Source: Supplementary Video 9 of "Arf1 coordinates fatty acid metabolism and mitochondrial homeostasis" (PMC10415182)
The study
The authors use budding yeast and a human cell line to ask how Arf1, its activity and its location in the cell bear on mitochondria and lipid metabolism. They compare normal yeast Arf1 with a temperature-sensitive mutant, Arf1-11.

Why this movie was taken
It is one of four (Videos 9–12) of yeast in which Arf1 or Arf1-11 is anchored to the ER, each at 23 °C and 37 °C. This one is normal Arf1 at 23 °C, the growth temperature. Arf1 without its first 17 residues is fused to GFP and anchored by the Sec66 transmembrane domain, in cells lacking their own ARF1. Tom70–mCherry marks mitochondria. The frames are greyscale, presumably the Tom70 signal; GFP is not evident. Labels give the authors' arrow code: yellow for fusion, white for fission. The first and last frames show different views, so clips may be joined. Methods say fusion/fission movies cover 2 min; frame interval and scale are not given, and many frames are duplicates.

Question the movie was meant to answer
Do mitochondria fuse or divide in these cells, and how often and where?

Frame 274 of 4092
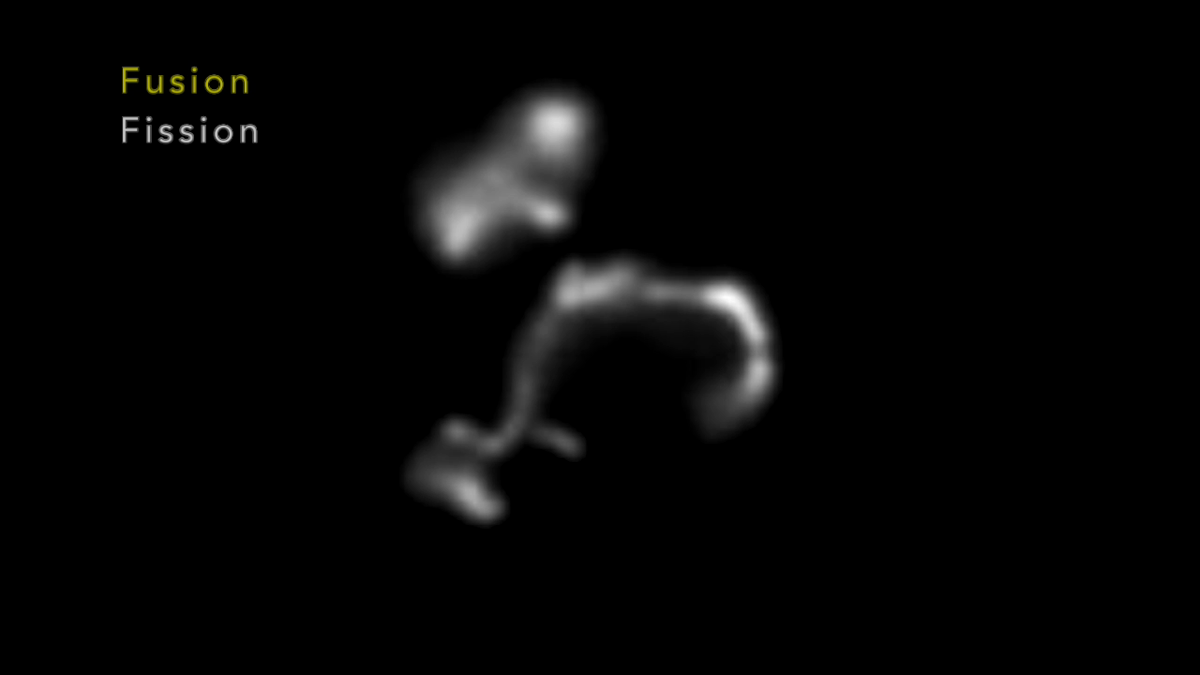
Mitochondria in this budding yeast form a tubular network that constantly remodels. Tom70–mCherry sits in their outer membrane, so a continuous signal suggests a shared outer membrane but cannot prove that the inner membranes or matrix are joined. In yeast generally, Fzo1 and Mgm1 fuse the outer and inner membranes, while the dynamin Dnm1, recruited through Fis1 and its adaptors, divides tubules, often where ER tubules wrap and constrict them. Arf1 normally cycles on and off Golgi membranes using its N-terminal amphipathic helix. Here that region is replaced by the Sec66 anchor, holding Arf1 on the ER, so the experiment asks whether Arf1 acting from there supports mitochondrial fusion and fission.

At the start the network is tubular rather than fragmented: one long mitochondrion curves in an arc, probably following the cell cortex, with a short side branch near its lower end, where it meets or overlaps a more compact group. Along the arc, brighter stretches alternate with thinner, dimmer ones, including a narrowing on its descending arm; this could be a constriction or simply a tubule leaving focus. A separate, blurred cluster lies beyond the arc, in the same cell, a bud or a neighbour, since no cell outline shows. No event is marked yet, and one frame cannot reveal a rate.

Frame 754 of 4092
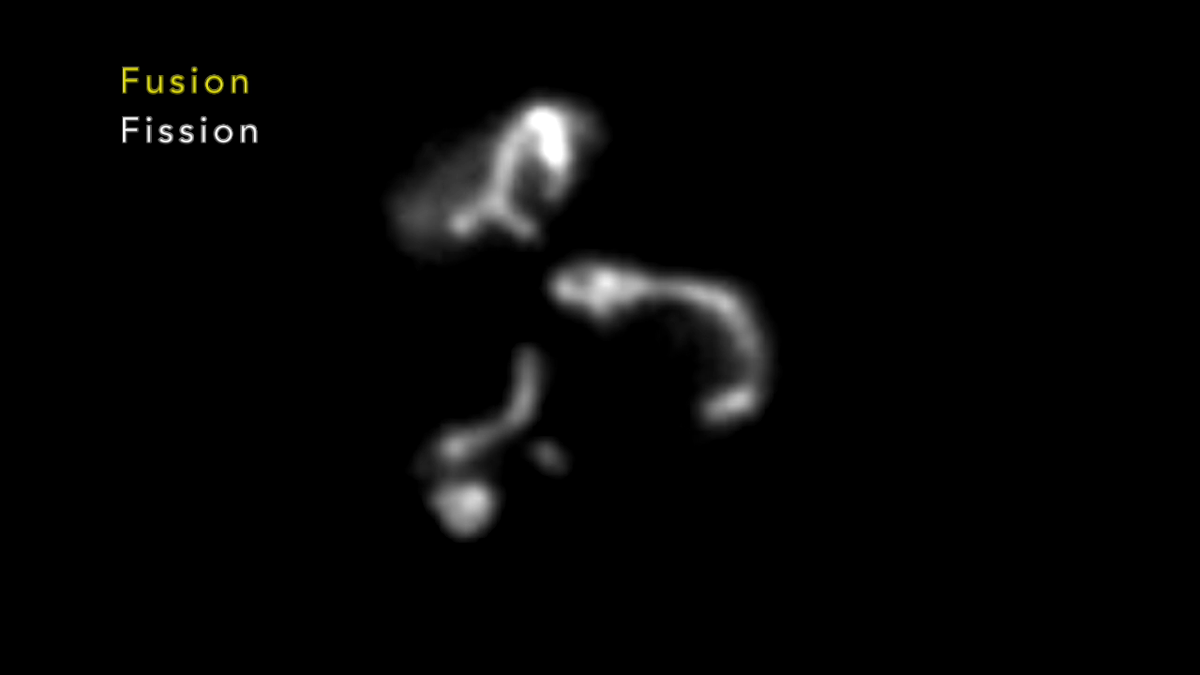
The mitochondrial network divides, so fission is active in cells whose Arf1 is anchored to the ER. The long tubule parts at its shoulder, where the thin arm leading to the compact group meets the thicker arc. This is the site the authors mark as fission. The tubule is still joined when the arrow appears; the link then dims to a partial gap, the two ends come back together as the thick segment folds over, and only then do they separate and draw apart. They stay separate to the end of the interval, which argues against a brief focus change. The hesitation suggests a constriction or contact that gave way late rather than one clean cut. Dnm1 probably made the cut, and tension along the tubule may have pulled the ends back, but neither is labelled.

The arc's narrowing on its far arm did not break, so it was not a committed division site. Near the top of the arc, a gap appears, fades, reopens and finally closes; with no mark, it could be fission and refusion or a thin link leaving focus. The short side branch now stands alone, so it either detached or merely overlapped the tubule earlier.

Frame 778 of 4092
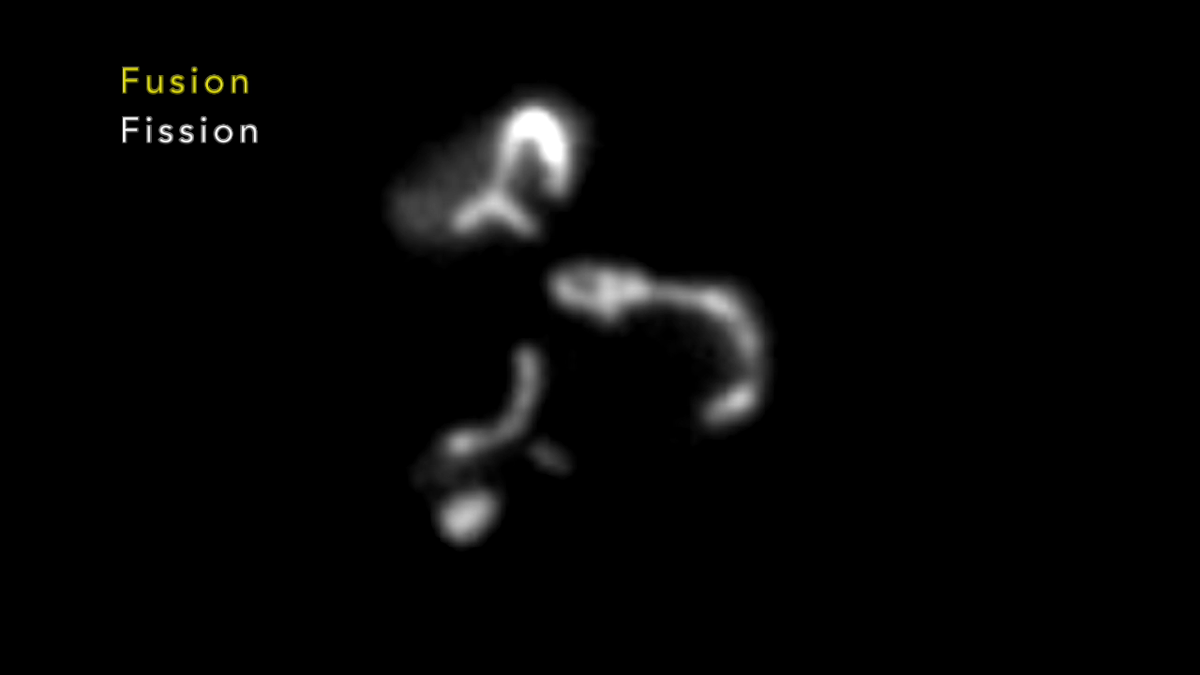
The network mostly holds its topology over this short interval. The two ends made by the marked fission stay well apart, and neither tubule re-forms the link, so the products of that division persist as separate mitochondria. No new fusion or fission is marked.

Within the larger product, the thick end next to the cut resolves more clearly into a small ring. A tubule folded back on itself, a fused loop or a swollen end could all look like this, and Tom70, an outer-membrane marker, does not tell them apart. The stretch joining this end to the rest of the arc, where the gap had just closed, becomes brighter and slightly thicker. The renewed contact there is therefore getting stronger rather than narrowing toward another break, which fits a join being consolidated, although a thin link settling into focus would look the same.

In the smaller group, the rounded body draws slightly away from the tubule above it. This is probably movement rather than a fresh division, since the signal between the two had already faded to about half of what it was when they ran together earlier. The small fragment remains isolated.

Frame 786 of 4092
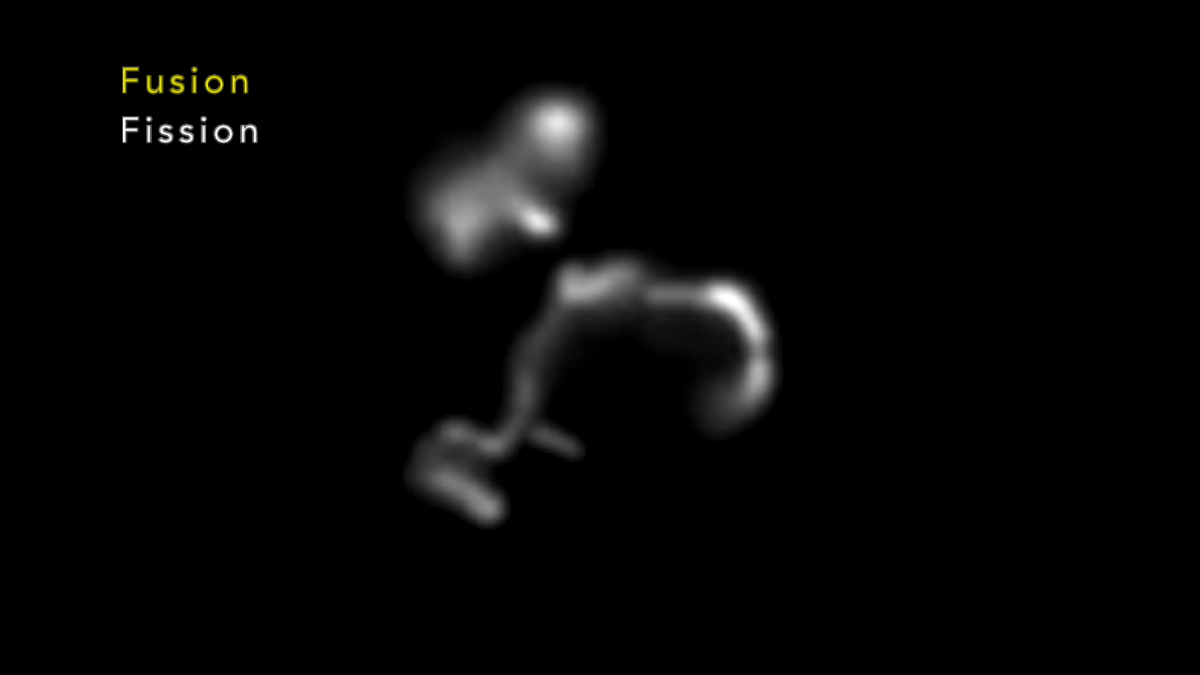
The mitochondria probably did not refuse here; the movie appears to have jumped back to the start of the clip. The tubule cut at the marked fission is whole again, the side branch touches it, and the far arm has its narrowing back, all as in the opening view. The separate upper mitochondria also blur at the same moment. Real fusion would join two tips locally after they met, but these ends were well apart and never seen to approach, and no fusion is marked. Fzo1- and Mgm1-driven fusion would not reset unconnected mitochondria all at once.

The count therefore stays at one marked fission and no marked fusion, and the divided products can be called separate only until the clip ended. If the same division follows again, it should not be counted twice. The restored tubule says nothing about whether ER-anchored Arf1 supports fusion.

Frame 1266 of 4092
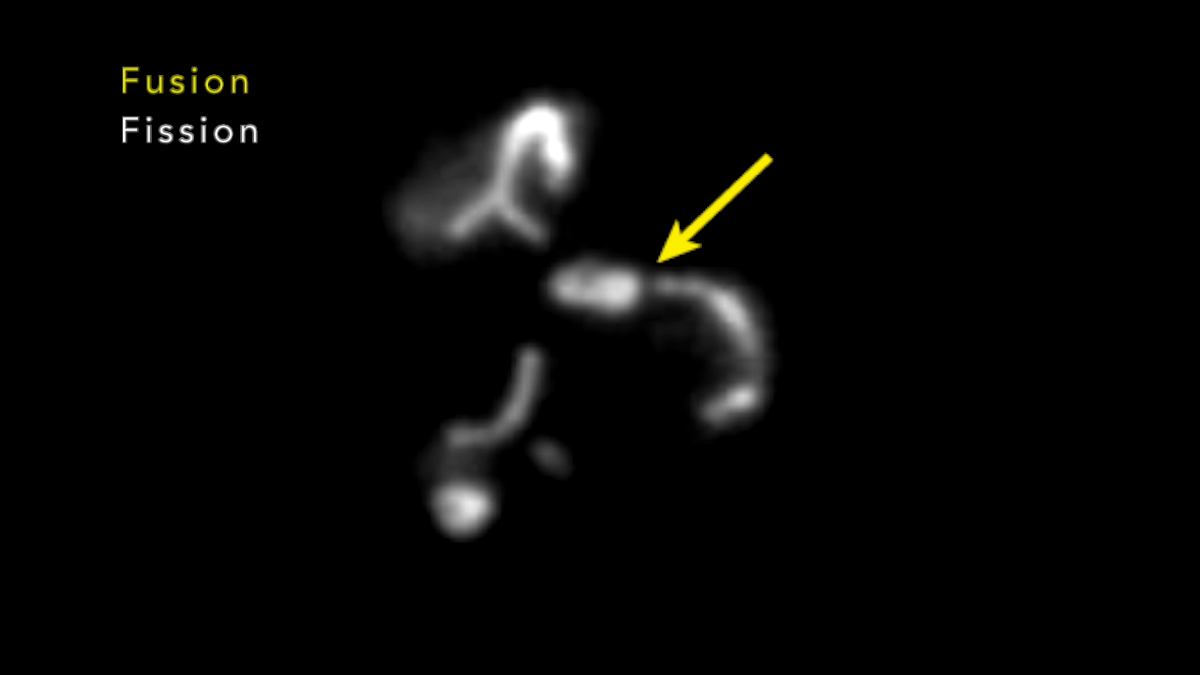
The same clip is replaying, now to show fusion: the authors mark the top of the arc, where the thick segment meets the thin tip of the far arm. These two ends part, touch again so that the tubule looks continuous, separate once more, and are now close, with only a faint bridge between them. This is the gap I earlier left unexplained, and the mark favours real contact. The final joining is not yet secure, however, and a thin link drifting through focus could still mimic part of this. Repeated contact before a stable join would fit Fzo1 tethering the outer membranes before they merge, but Tom70 cannot show that, nor inner-membrane fusion.

The shoulder division also recurs and should not be counted again. Just before it, the thick segment resolves into a hairpin, so its later ring-like look probably reflects a folded tubule rather than swelling. The separate upper group sharpens into a three-way branch, probably through focus.

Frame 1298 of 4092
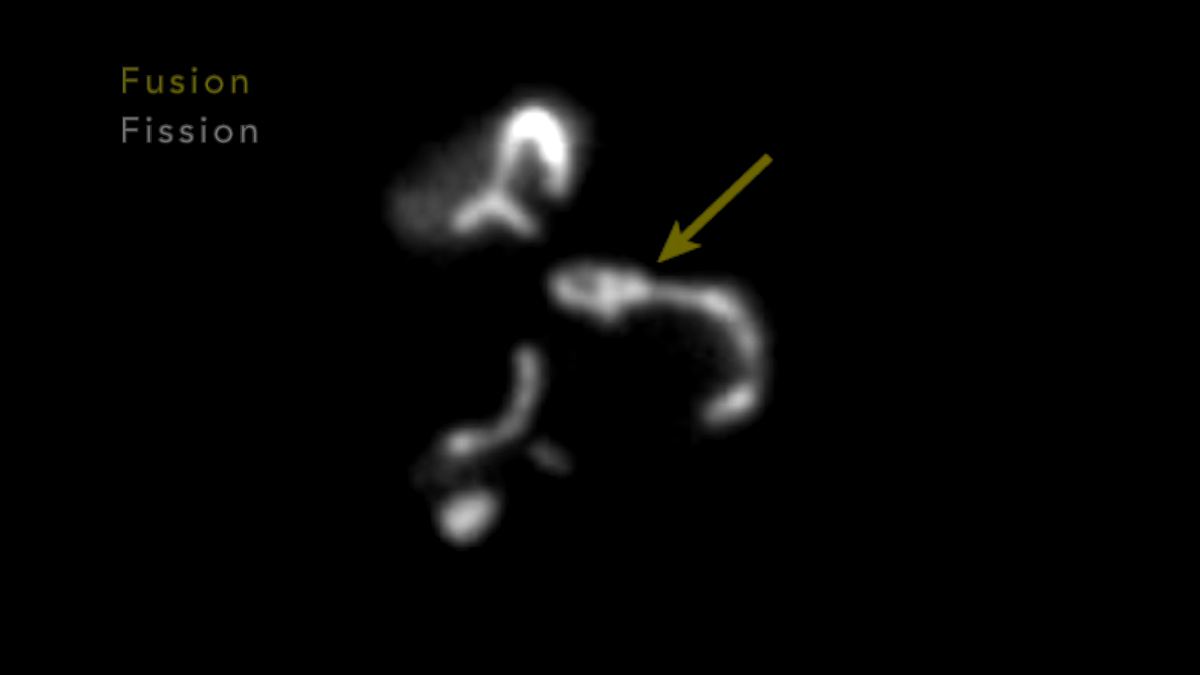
The thick segment and the thin tip of the far arm now join, completing the fusion the authors marked. The faint bridge fills in until Tom70 signal runs unbroken from one into the other, brighter than in the earlier contacts, and stays continuous as the arrow fades. That favours outer-membrane fusion, probably driven by Fzo1. How long it lasts is unknown, however: the clip ends about four images after the join forms, whereas an earlier contact at this same site looked continuous for about a dozen images and still reopened. Stable end-to-end contact or a link returning to focus is not excluded, and mixing of inner membranes or matrix remains untested.

This segment, recently cut from the compact group at its other end, thus regains its partner on this side. Cells with Arf1 only on the ER can therefore probably do both, with one marked fission and one marked fusion in this clip, too few for a rate.

The thick segment opens into a small loop with a short stub beneath it, so it could be a folded tubule or a closed ring. The shoulder cut stays open.

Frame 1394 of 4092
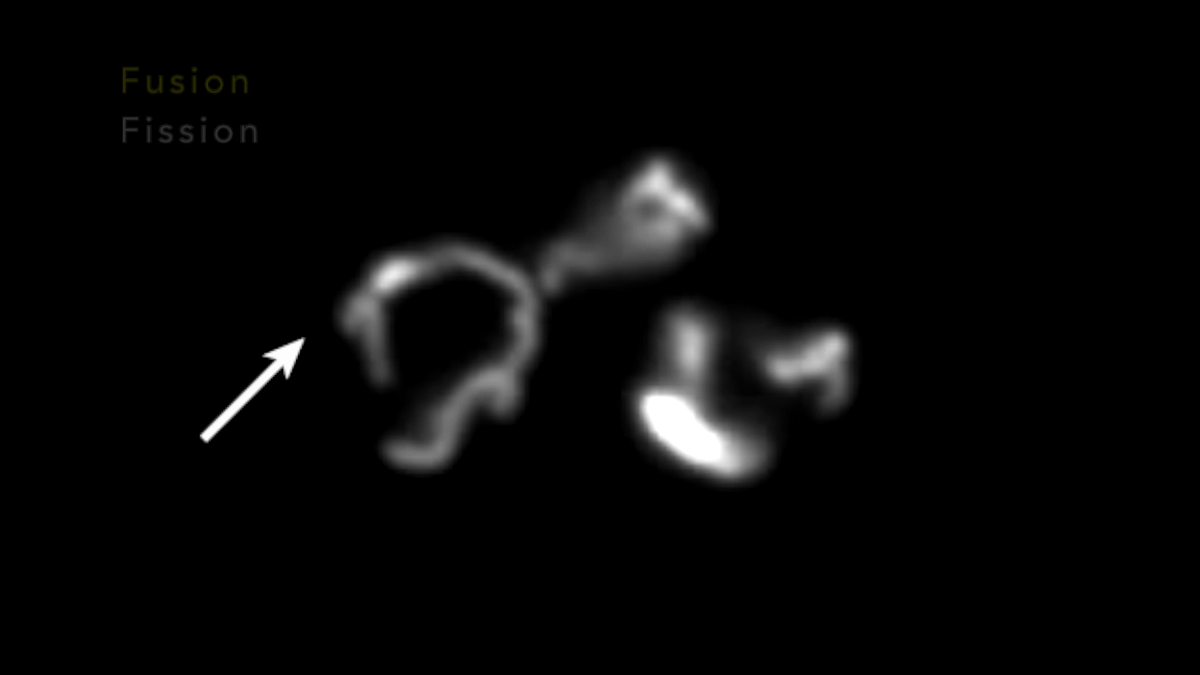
A second clip, probably of a different cell or group of cells, now begins, so the differences from the last view are not remodelling. Here too the mitochondria are tubular with Arf1 held on the ER: one long, thin tubule curves into an open ring, probably along the cell cortex, and carries a short side stub before its lower end folds inward. Such branches usually arise when a tip fuses with a tubule's side, but crossing tubules could look the same.

The authors already mark fission at the outer edge of this ring, where the tubule forks below a brighter stretch into a short outer prong and a longer descending arm. Tom70 signal still appears joined there, so no division is visible yet; the fork may be a true branch or two overlapping tubules. The open gap between that arm and the lower end is already present, so it cannot be counted as a division. The blurred group nearly touching the ring and the dense, bright mitochondria farther off may belong to buds or neighbours.

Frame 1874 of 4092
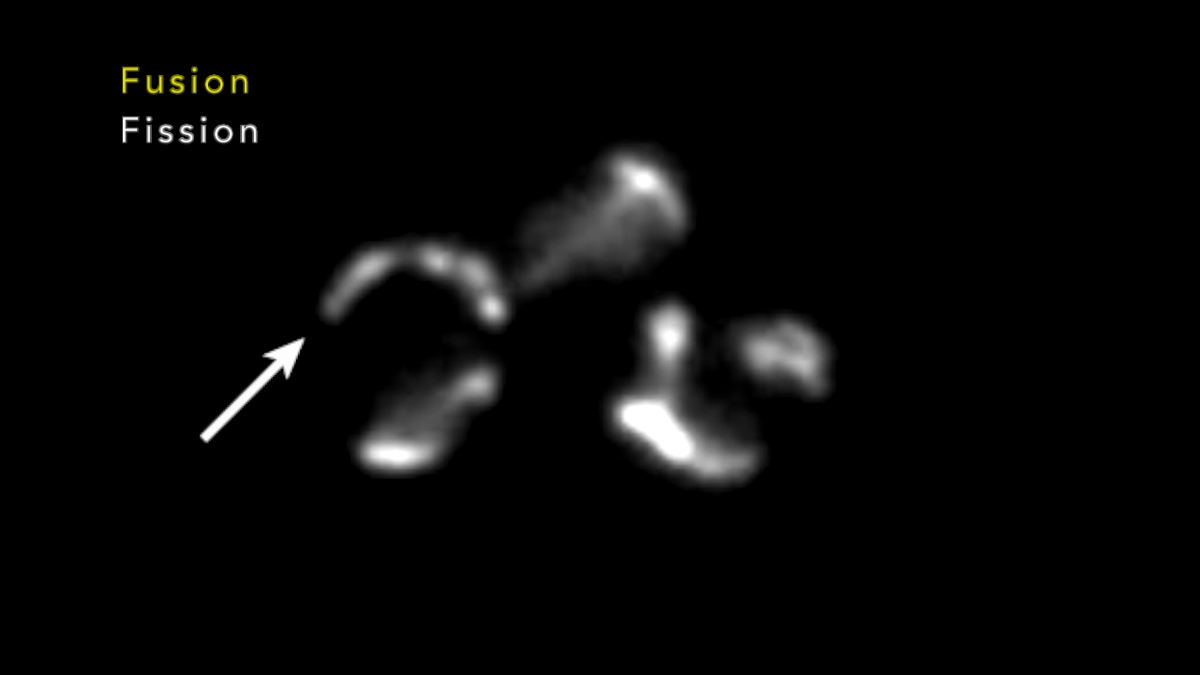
The ER-anchored Arf1 cells divide a mitochondrion again, this time at the outer edge of the ring. The fork I described there first resolves into one smooth, continuous tubule, so it was more likely a fold or overlap than a stable branch. The tubule then parts at the marked site, and the upper end stays separate. Almost as soon as the lower arm is released, its other tip meets the end of the lower tubule, and Tom70 signal runs from one into the other as a U. The arm shortens and blurs but is still attached when it briefly sharpens again as a short limb. This looks like a fusion following the cut, but it is unmarked and close contact could look the same.

A second gap then opens on the opposite side. The tubule thins and dims above a bright spot before the ends separate and draw further apart, leaving an arc and a lower group. This could be another Dnm1-driven division, but it is unmarked, and the lower group is blurring, so focus loss is possible. The arc's new beading could mean constrictions or uneven focus. The upper group touches the ring for a while and withdraws, showing that contact need not produce lasting fusion.

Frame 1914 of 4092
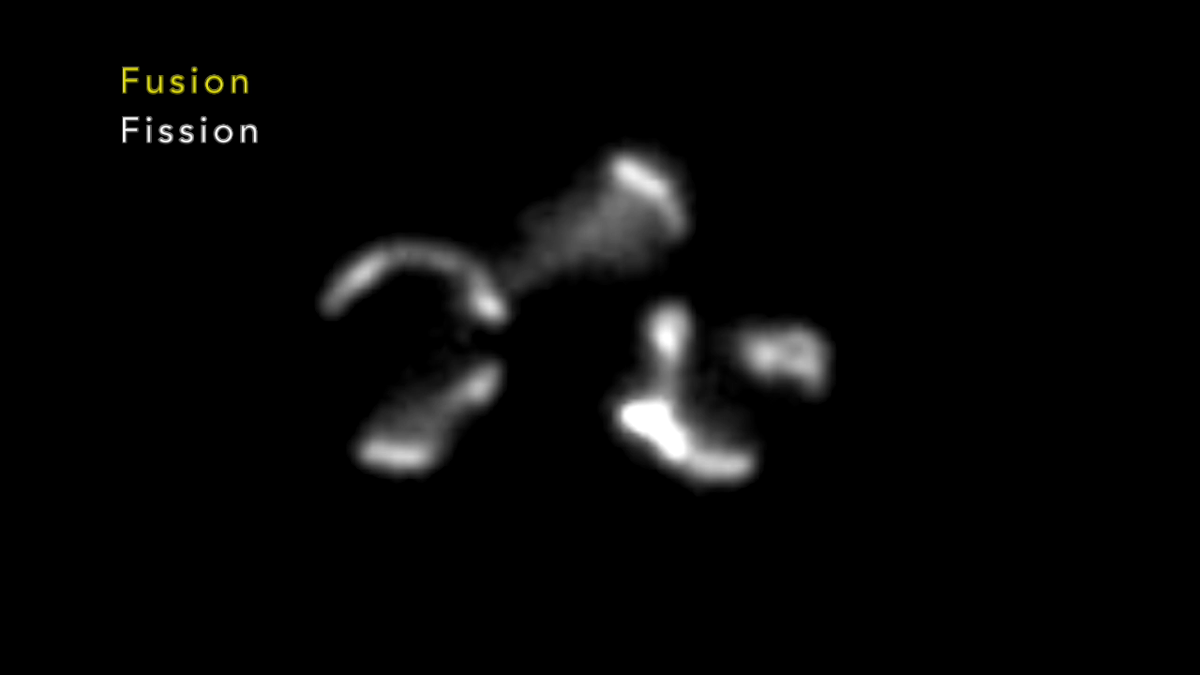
The network holds its topology over this short interval, so the marked division at the ring's outer edge persists: the arc's free end stays blunt and separate, with no tubule regrowing or returning to meet it as the arrow disappears. No new event is marked.

The arc's beads smooth out into a continuous tubule with a thinner, dimmer crown and a brighter end, and nothing breaks. The beading therefore was probably not a set of committed fission constrictions; shifting focus or small changes in tubule thickness fit better.

The second, unmarked gap also stays open. Its two ends roughly hold the distance they reached earlier, when they drew apart to about twice their first separation, with at most a trace of signal between them. A cut tubule whose ends first recoil and are then held in place, perhaps by cortical or ER contacts, could look like this, as could a link passing out of focus, so I would still not count it as fission.

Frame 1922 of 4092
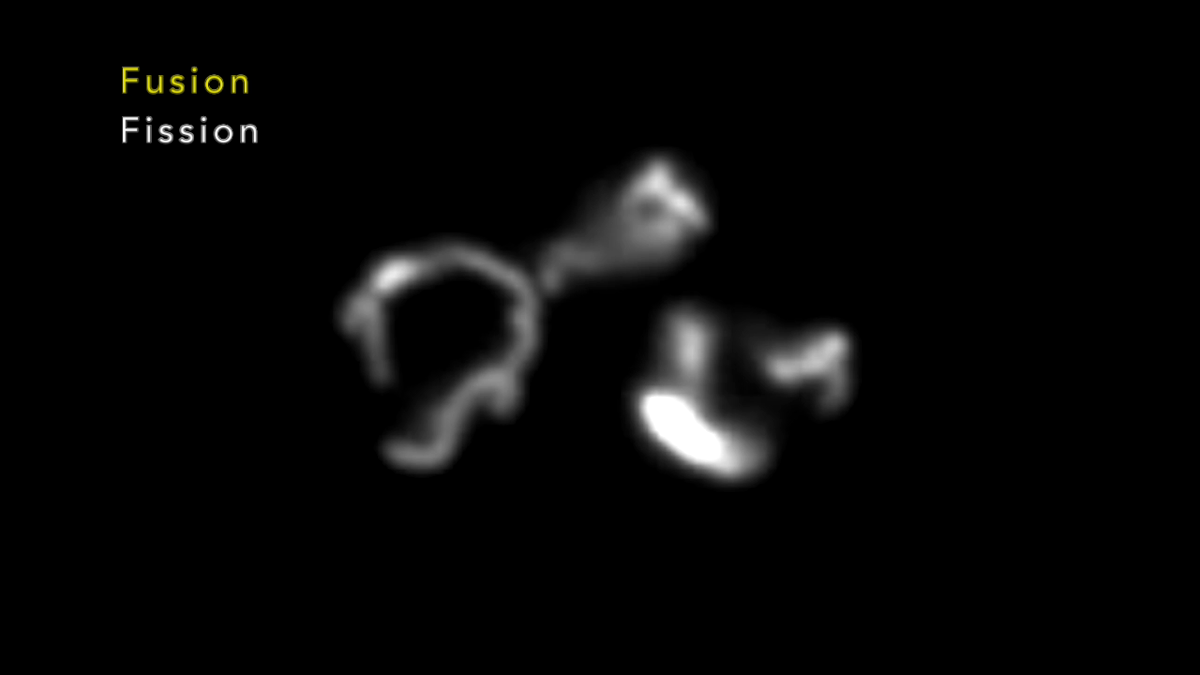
The mitochondria did not fuse here; the second clip has almost certainly restarted. Both breaks in the ring are mended at once, and the opening anatomy is back: the fork at the outer edge below the bright stretch, and the side stub where the lower end folds inward. The separate upper and bright neighbouring mitochondria change shape in the same step. Fusion by Fzo1 and Mgm1 would join individual tips after contact and would not reset unconnected organelles together, and no fusion is marked.

The total therefore stays at two marked fissions and one marked fusion over the two clips, and the ring's marked division can be called lasting only until its clip ended. As in the first clip, the replay may be there to show another event. The side opposite the fork is again one continuous tubule, so the unmarked gap can be judged afresh if it reopens.

